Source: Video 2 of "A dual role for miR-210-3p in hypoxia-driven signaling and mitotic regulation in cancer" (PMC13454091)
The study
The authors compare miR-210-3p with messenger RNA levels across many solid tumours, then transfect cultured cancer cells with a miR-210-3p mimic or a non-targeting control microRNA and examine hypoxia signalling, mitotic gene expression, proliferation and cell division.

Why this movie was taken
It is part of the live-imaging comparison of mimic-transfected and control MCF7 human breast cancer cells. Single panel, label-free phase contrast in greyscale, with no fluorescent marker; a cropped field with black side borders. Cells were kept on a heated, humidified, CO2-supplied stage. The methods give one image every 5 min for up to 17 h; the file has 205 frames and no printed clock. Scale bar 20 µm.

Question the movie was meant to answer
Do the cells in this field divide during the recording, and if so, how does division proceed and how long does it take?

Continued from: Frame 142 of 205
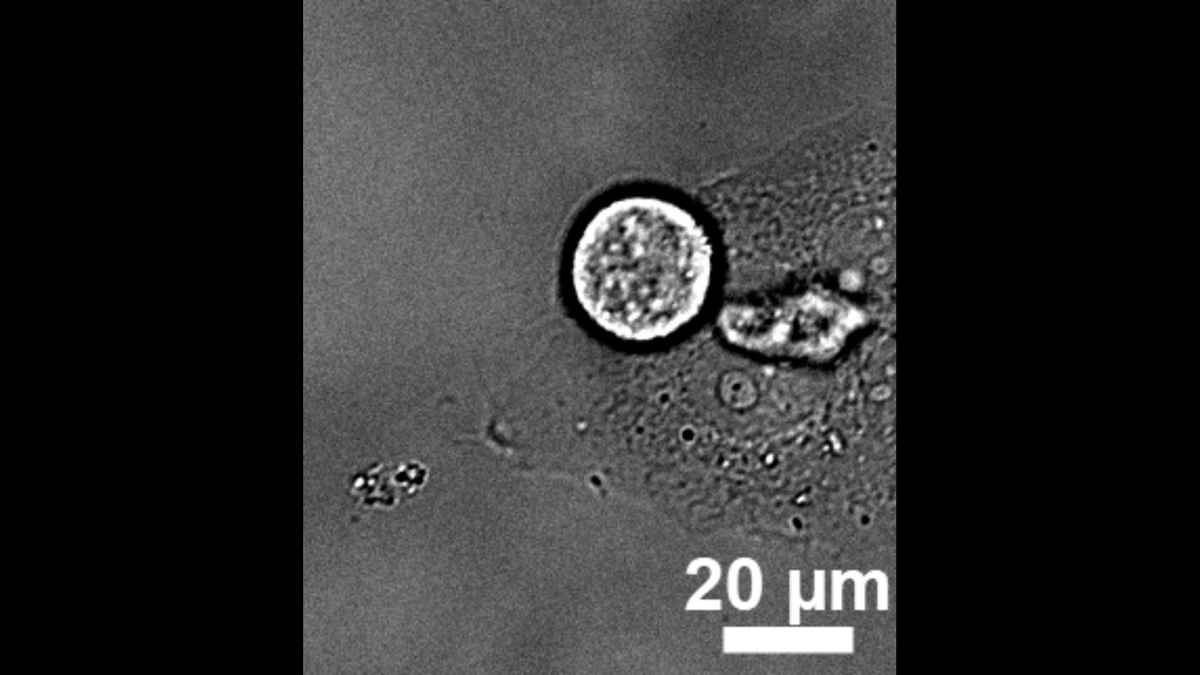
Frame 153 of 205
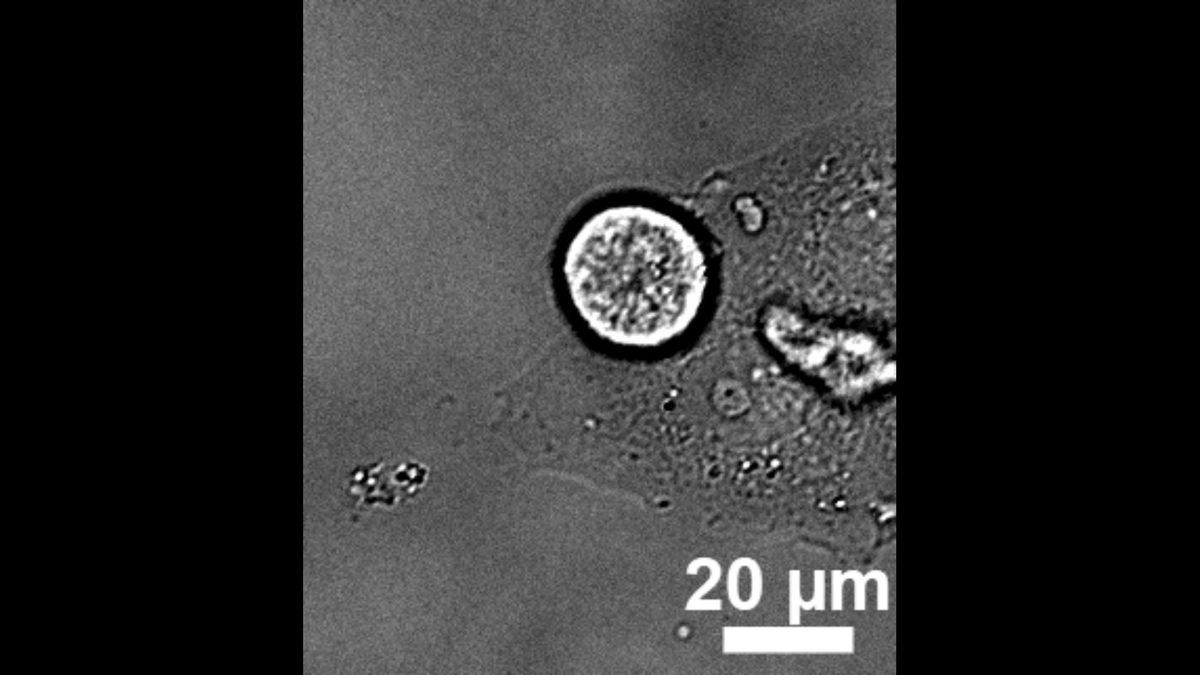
The rounded cell is still held in mitosis, now a little over five hours after becoming a sphere at 5 min per frame. It stays about 21 µm across, with no polar elongation or furrow, so cortical tension is still balanced by internal pressure. It has not flattened either, so it shows no sign of slipping out of mitosis undivided; cyclin B–CDK1 activity is probably still high under an unsatisfied checkpoint. Its coarse granules became finer and more even, with brief streaks but no lasting plate; organelles may have dispersed, though a focus change could look the same.

The irregular body left the rounded cell within 10–20 min, tilted and moved deeper into the island, then slowed. Their contact was therefore passing, and losing it released no division.

The neighbour behind ruffled its upper margin midway, then smoothed it. A small two-lobed body appeared over it at the end, perhaps shed or floating material. The lower cell lost its corner fold and keeps a ring-shaped, nucleolus-like body, consistent with interphase.

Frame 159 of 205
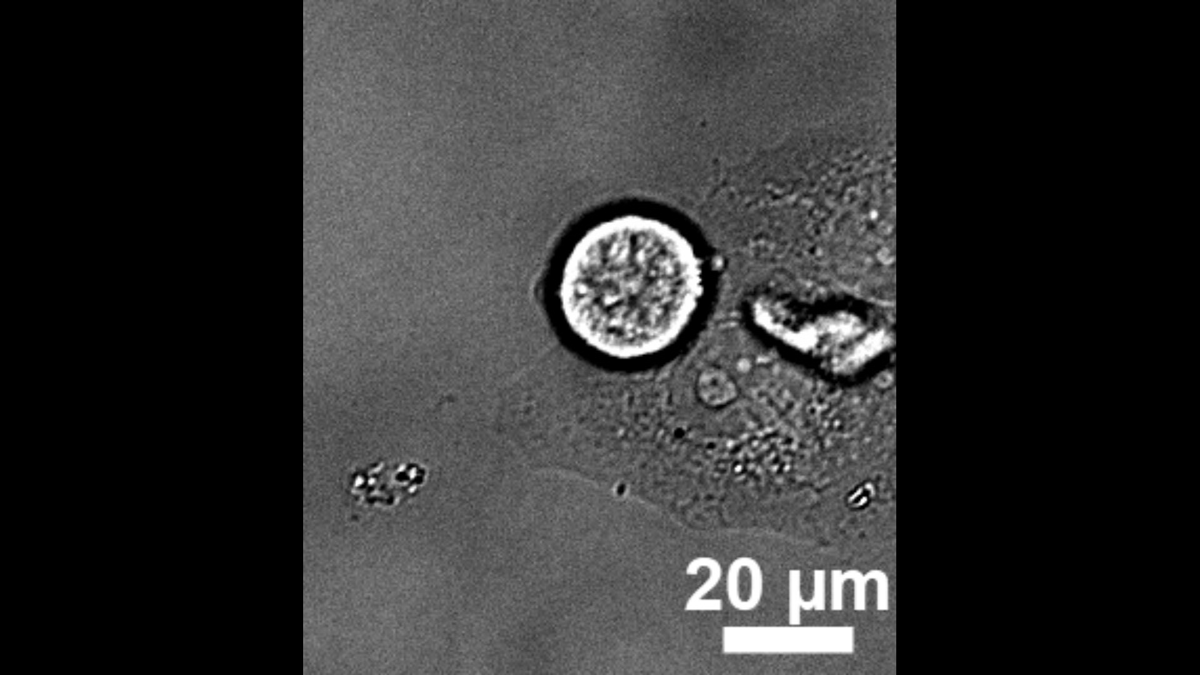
The rounded cell is still held in mitosis, now about 5 h 40 min after becoming a sphere at 5 min per frame. It keeps a diameter of about 21 µm, with no furrow, elongation or respreading, so cortical tension probably still balances internal pressure. Its interior turned coarser again, with clumps and streaks rearranging between frames. Organelles are still moving, but no plate is shown. A lasting spindle-checkpoint signal remains the likeliest explanation.

The bead on the cortex beside the neighbour returned in the last 5–10 min. It is probably a small bleb or membrane on a retraction fibre, and with no wider blebbing, apoptosis is still not favoured.

The two-lobed body was gone within 5 min, which favours floating material. The neighbour raised one brief ruffle and the irregular body levelled out. The lower cell's ring-shaped body became clearer; at about 6 µm it is large for a nucleolus and could be a vacuole, so the cell's spread shape is better evidence for interphase.

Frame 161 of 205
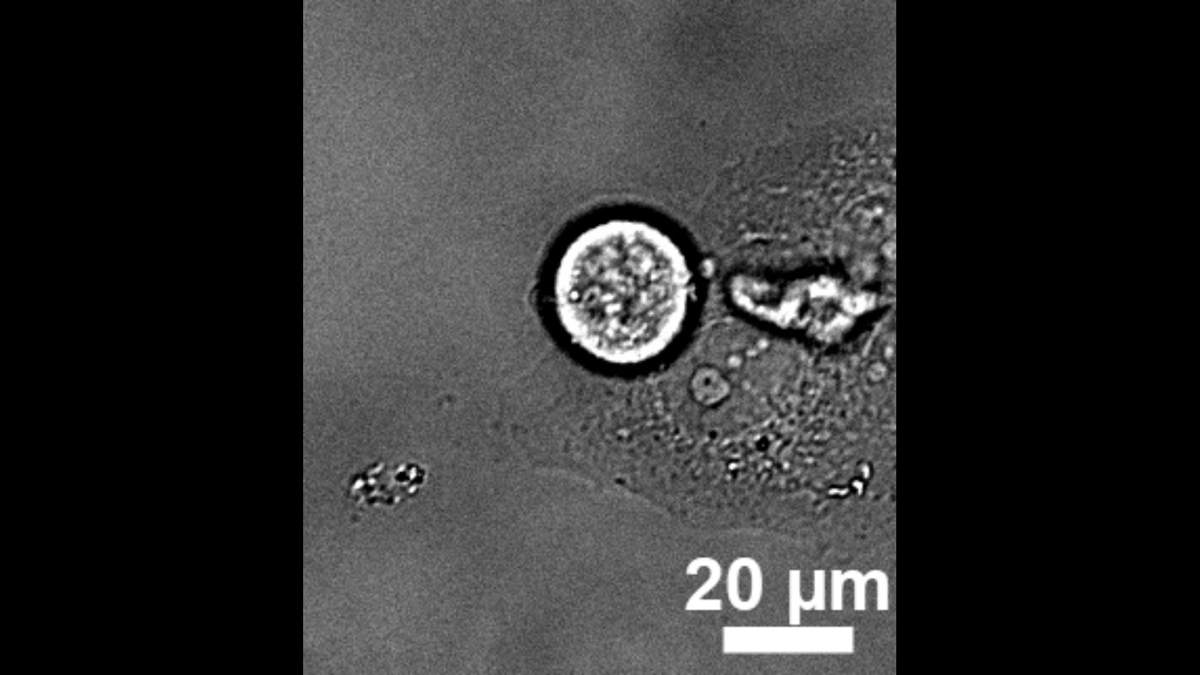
The rounded cell is still arrested before anaphase, now about 5 h 50 min after becoming a sphere at 5 min per frame. It remains about 21 µm across, with no furrow, elongation or respreading in these 10 min. Granules reshuffle without forming a plate, so a persistent checkpoint signal remains the likeliest explanation, though chromosomes cannot be seen.

The bead beside the neighbour persists, and the nearby cortex carries fine, changing irregularities, probably retraction fibres or small membrane protrusions. A fainter bulge and spike also show on the opposite, outer side of the cell. They are few and tiny, so this is not the widespread blebbing of apoptosis.

The irregular body levelled further and moved about 3 µm toward the rounded cell, which itself shifted outward about 1 µm. Debris outside the island stayed put, so the movement is real; neighbours probably carry the body.

In the lower cell, the ring-shaped body now seems to border a smooth, granule-poor area that could be the nucleus. That makes a large nucleolus plausible again, although a vacuole is not excluded.

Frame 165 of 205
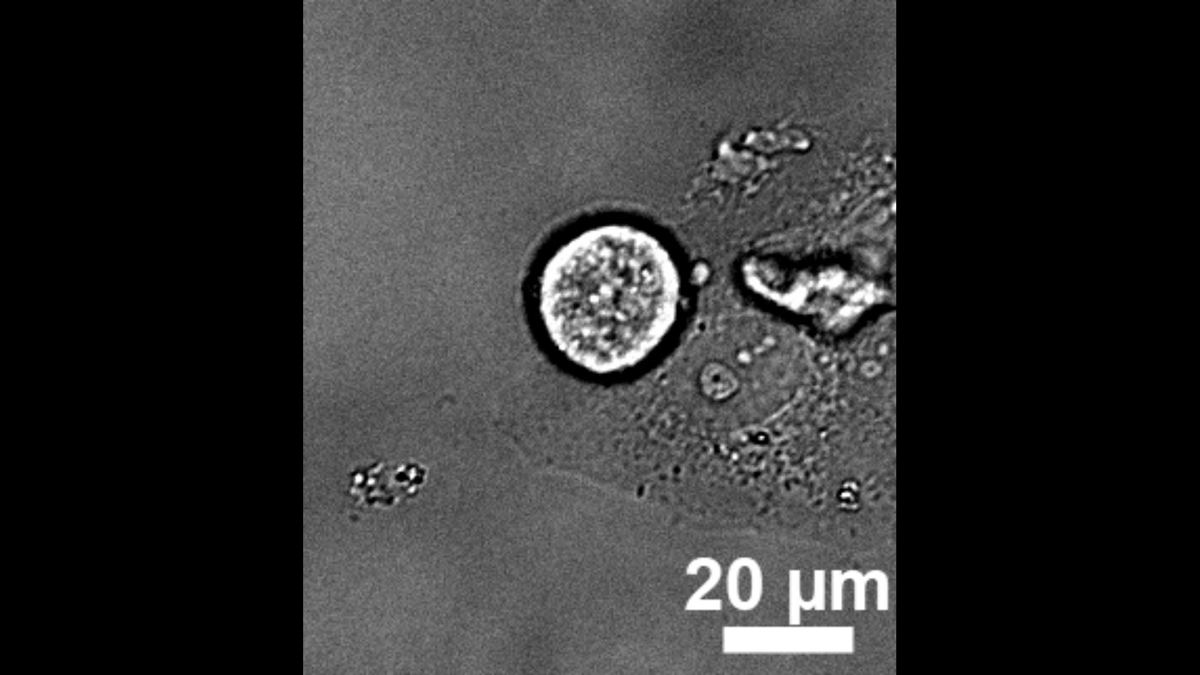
The rounded cell is still held in mitosis without dividing, now a little over six hours after becoming a sphere at 5 min per frame. In the last 5–10 min its outline became slightly oval along a diagonal, about 21 by 23 µm. Similar ovals have evened out before, and with no furrow this is not anaphase. It drifted about 2 µm outward while the debris outside the island stayed put, so its anchorage is probably loose. Granules keep moving without forming a plate, and an unsatisfied checkpoint remains the likeliest cause. The bead and fine cortical spikes persist beside the neighbour, without wider blebbing.

The neighbour behind acquired a thick, folded, spiky structure at its upper margin within the last 5 min, probably an actin-driven ruffle. A floating body passed nearby 10 min earlier, so settled material is possible.

In the lower cell, a clearer oval boundary now encloses the ring-shaped body. This looks like a nuclear envelope, favouring a nucleolus with a central cavity over a cytoplasmic vacuole, and supporting interphase.

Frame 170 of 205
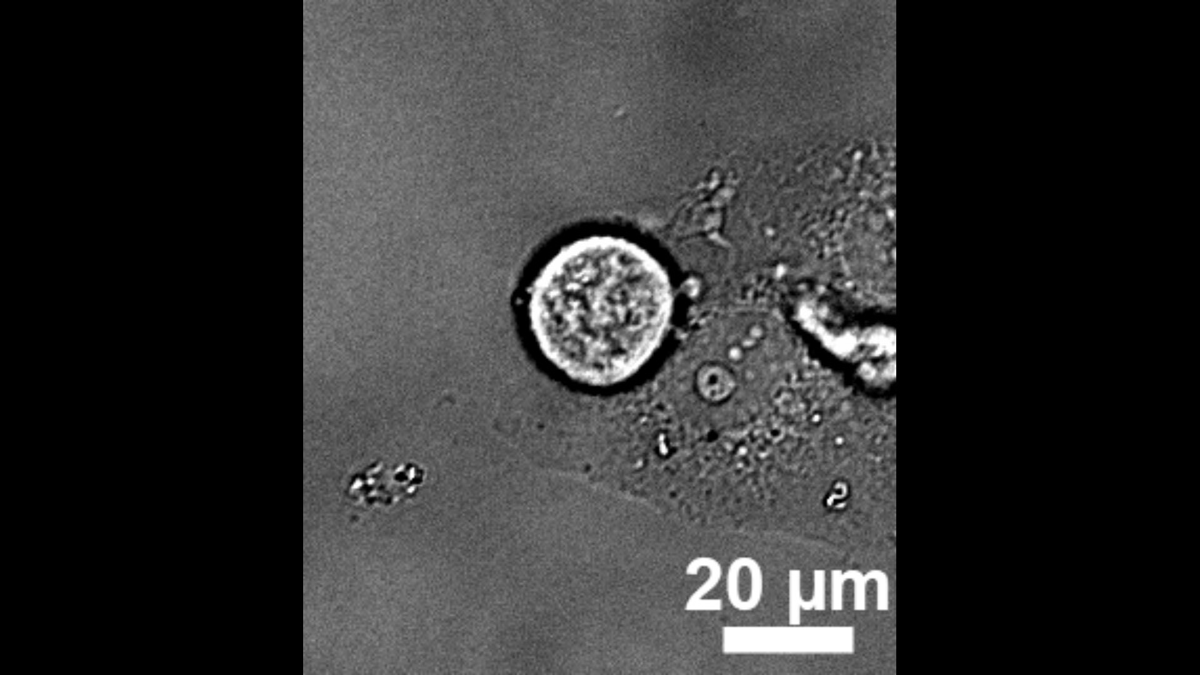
The rounded cell is still held in mitosis, now about 6.5 hours after becoming a sphere at 5 min per frame. It stays slightly oval, about 22 by 23 µm, without furrow, polar elongation or respreading. Its granules reshuffle without a lasting plate, so an unsatisfied checkpoint remains likeliest. It drifted about 2–3 µm outward and toward the lower cell, and its bead stretched briefly into a teardrop before rounding up again, as membrane on a retraction fibre would. Tiny dots persist on the outer cortex and a few more lie on the side facing the lower cell, but this is not widespread blebbing.

The neighbour's folded structure moved about 10 µm toward the rounded cell, compacted, then thinned into spiky branches, probably a ruffle folding back and flattening. The irregular body moved about 8 µm deeper into the island.

The lower cell's clear nuclear outline now encloses the ring-shaped body and a row of smaller ones, probably nucleoli, strengthening the case for interphase.

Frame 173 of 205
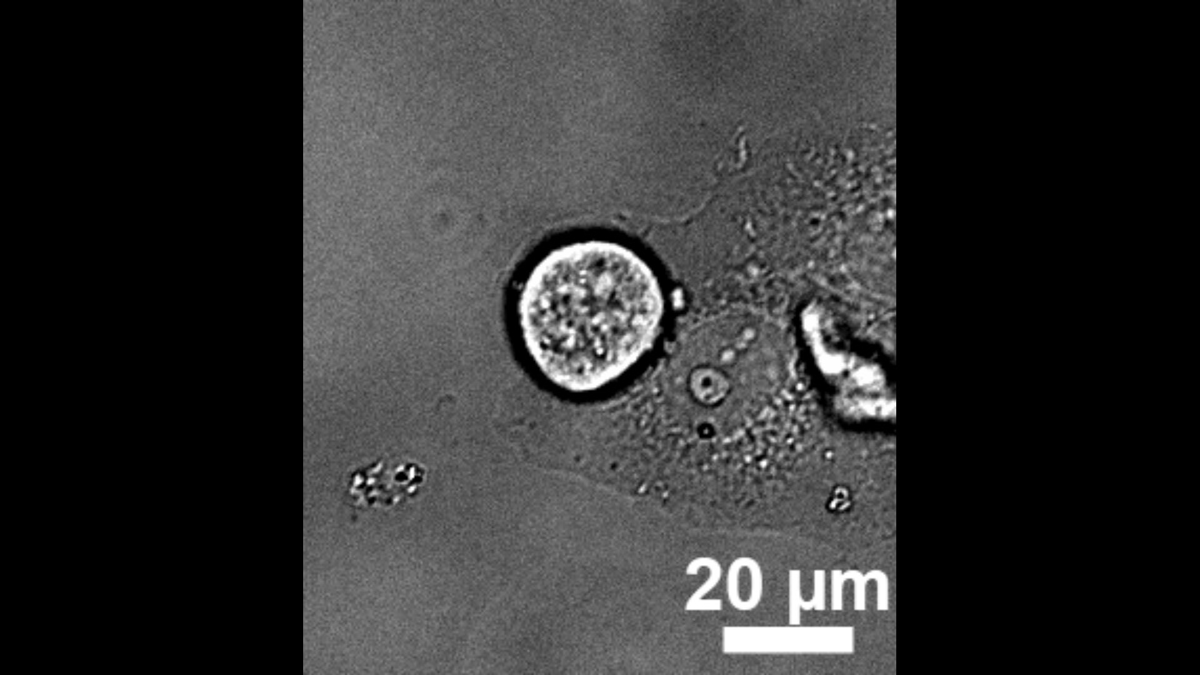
The rounded cell is still in mitosis without dividing, about 6 h 50 min after becoming a sphere at 5 min per frame, but its cortex is no longer so evenly balanced. Mostly in the last 5 min, the end toward the lower cell narrowed and the side facing that cell's nucleus straightened, giving a blunt pear shape of about 22 by 23 µm. Uneven cortical tension, local adhesion or pressure from neighbours could do this. A one-sided taper without a furrow is not anaphase, although it could precede a change. Granules still form no lasting plate, and the bead sits closer to the cortex.

The neighbour's fold disappeared within 5 min, replaced by a thin lamella with a smooth, concave edge and a small spiky corner. The fold therefore probably flattened into renewed spreading.

The irregular body swung steeper, mostly in the last 5 min. The lower cell keeps its nuclear outline and nucleolus-like bodies, consistent with interphase.

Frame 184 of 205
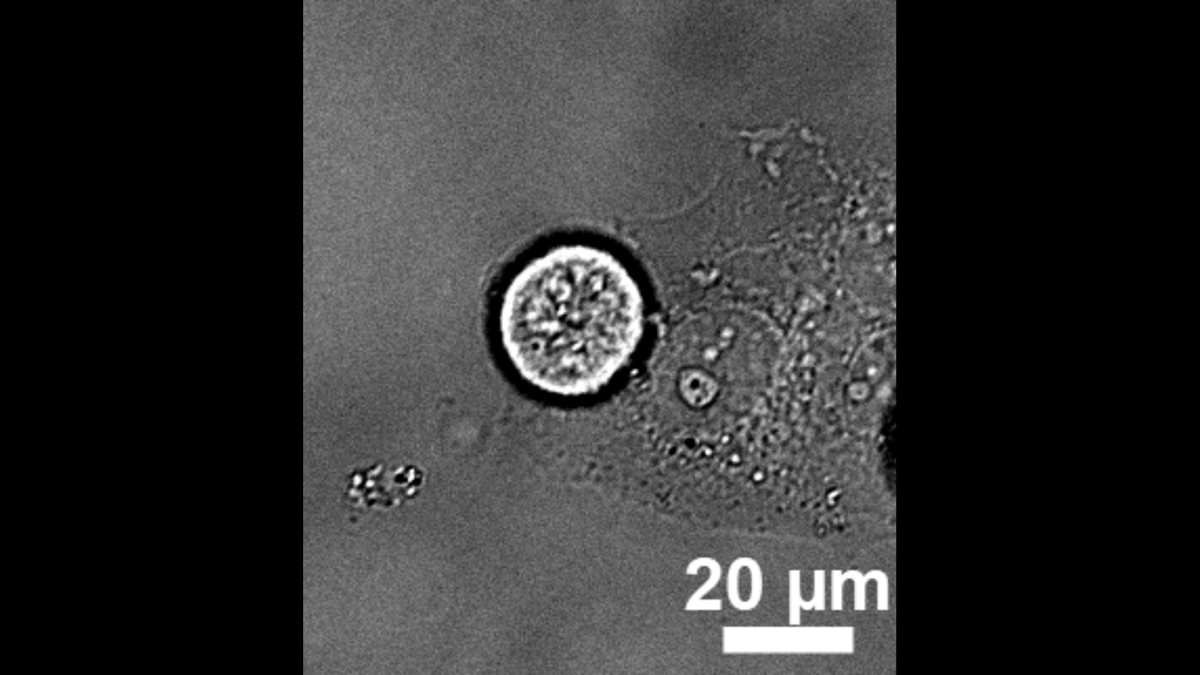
The rounded cell is still held in mitosis without dividing, now about 7 h 45 min after becoming a sphere at 5 min per frame. Its blunt pear shape evened out within the first 10–20 min, so the taper was a passing imbalance of tension, adhesion or pressure, and not a step toward cleavage. It stays about 22–23 µm across and drifted some 3 µm outward while the debris stayed put, so its anchorage is still loose. Its granules look coarser and streakier at the end, but no plate or furrow forms; a lasting checkpoint signal remains likeliest.

The irregular body levelled and reached toward the rounded cell, tilted partly back, then withdrew almost out of view within the last 10 min. A nucleus with nucleoli now shows where it lay, so it probably rested on top of a spread interphase cell and was not wedged between cells.

The neighbour behind kept its concave edge and raised a spiky ruffle in the last 10 min. The lower cell keeps a clear nuclear outline and nucleoli.

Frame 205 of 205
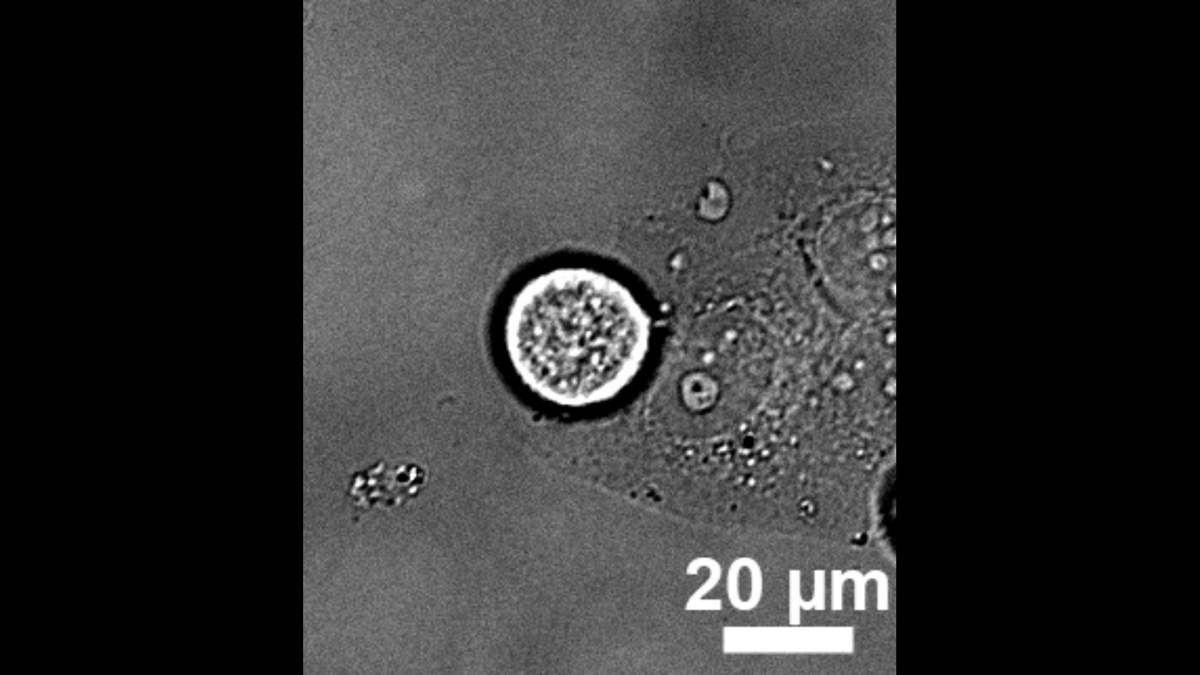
The rounded cell ends the recording undivided, about 9.5 hours after becoming a sphere and nearly 11 hours after its nucleolus vanished, at 5 min per frame. It stays about 22 µm across without furrow, respreading or widespread blebbing, so cleavage, slippage and death are all unshown. Its granules became finer and more even, with no plate. A lasting spindle-checkpoint signal still fits best. With chromosomes unlabelled, mitotic arrest remains an inference, but the lost nucleolus and the earlier turning granule band make rounding outside mitosis less likely.

The cortex repeatedly drew into a small point toward its neighbour, ending with beads on a thin tether, probably a retraction fibre. The cell moved about 3 µm toward the lower cell, mostly in the last 20 min, so it is held but loosely. Bright bodies that appeared near it about 15 and 35 min into the interval were gone in the next frame, so they were probably floating, not daughters.

The neighbours remain spread with visible nucleoli. No division is seen here, so its duration cannot be measured; any effect of miR-210-3p needs comparison with control cells.

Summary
MCF7 cells at an island's edge grip the substrate with thin lamellae. To divide, such cells normally release adhesions, tense the actomyosin cortex into a sphere, align and separate chromosomes, then cleave. At 5 min per frame, the leading cells stayed spread for about 6 h, cycling through ruffling, retraction and respreading. The upper leading cell's nucleolus-like body was gone by about 6.1 h (frame 74). Its lamella withdrew at once, leaving retraction fibres and a lemon shape by 6.3 h (frame 77) and a near-sphere by 7.5 h (frame 91). A second cell at the island's upper edge rounded in the same minutes (frames 73–76) and left view by about frame 119 without visible division. From about frame 104 to 134 the first cell carried a band of granules along its slightly longer axis. Band and axis turned together for most of this time, and the band turned about a right angle in all, probably a metaphase plate and spindle rotating, before it dispersed. The cell then stayed rounded until the recording ended at 17 h, about 22 µm across, with no cleavage, respreading or widespread blebbing. Cortical tension probably balanced internal pressure throughout, while a spindle-checkpoint signal probably held CDK1 active. Nearby cells remained spread, several with visible nucleoli. A thick irregular body moved over the island and left view at frame 183, unidentified.

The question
The movie answers the question partly. No cell followed here visibly divides. One almost certainly enters mitosis: its nucleolus-like body is lost between frames 69 and 74, rounding runs from frame 74 to about 91, and a probable plate shows from about frame 104. Frames 91–205 show it rounded for about 9.5 h without a furrow or daughters, so division time cannot be measured and 9.5 h is a minimum for the time spent rounded.

The paper's companion movie, listed as the control, shows what routine division looks like under the same kind of imaging. Two of its cells went from sphere to furrow in about 30 min (frames 91–97 and 105–111), one with a plate visible edge-on, if its frames are also 5 min apart. Against that, this cell is arrested or very strongly delayed. The order of the supplements makes this the miR-210-3p movie, so the contrast is what a mimic effect would predict. In other work, miR-210-3p lowers PLK1 in HeLa cells, and PLK1 loss arrests mitosis (PMC4861912). Still, one fully followed cell, without visible chromosomes and with no recorded fate, cannot establish the effect.

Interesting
1. The probable plate formed about 2.5 h after the nucleolus vanished, lasted some 2.5 h and dispersed without anaphase, after which the cell stayed round for over 5 h. This resembles chromosome scattering from failing cohesion, which in arrested HeLa cells begins 44–360 min after the nuclear envelope breaks down and reactivates the checkpoint (PMC3149067). I am fairly confident of the band and its rotation, moderately confident that it was a plate, and unsure why it dispersed; a tilt is possible, and a small focus shift came at frame 136. Imaging H2B and tubulin reporters in mimic and control cells, with MPS1 inhibition to test the checkpoint, would settle it.

2. Band and cell axis turned slowly together, by about 35° over 70 min between frames 112 and 126. Loss of PLK1 activity in metaphase raises cortical dynein and alters spindle orientation in human cells (PMC6240335), so reduced PLK1 could link the arrest to the turning. This is a guess. Restoring miR-resistant PLK1 and measuring spindle angle and cortical NuMA would test it.

3. The rounded cell moved roughly 15 µm between frames 142 and 205 while the outside debris stayed fixed, and a bead or thin tether often persisted on the neighbour's side. Neighbours may push a weakly anchored cell. The movement is clear; the mechanism is a guess. Labelling membrane, active integrin β1 and E-cadherin, with traction imaging, could separate pushing from tethered pulling.

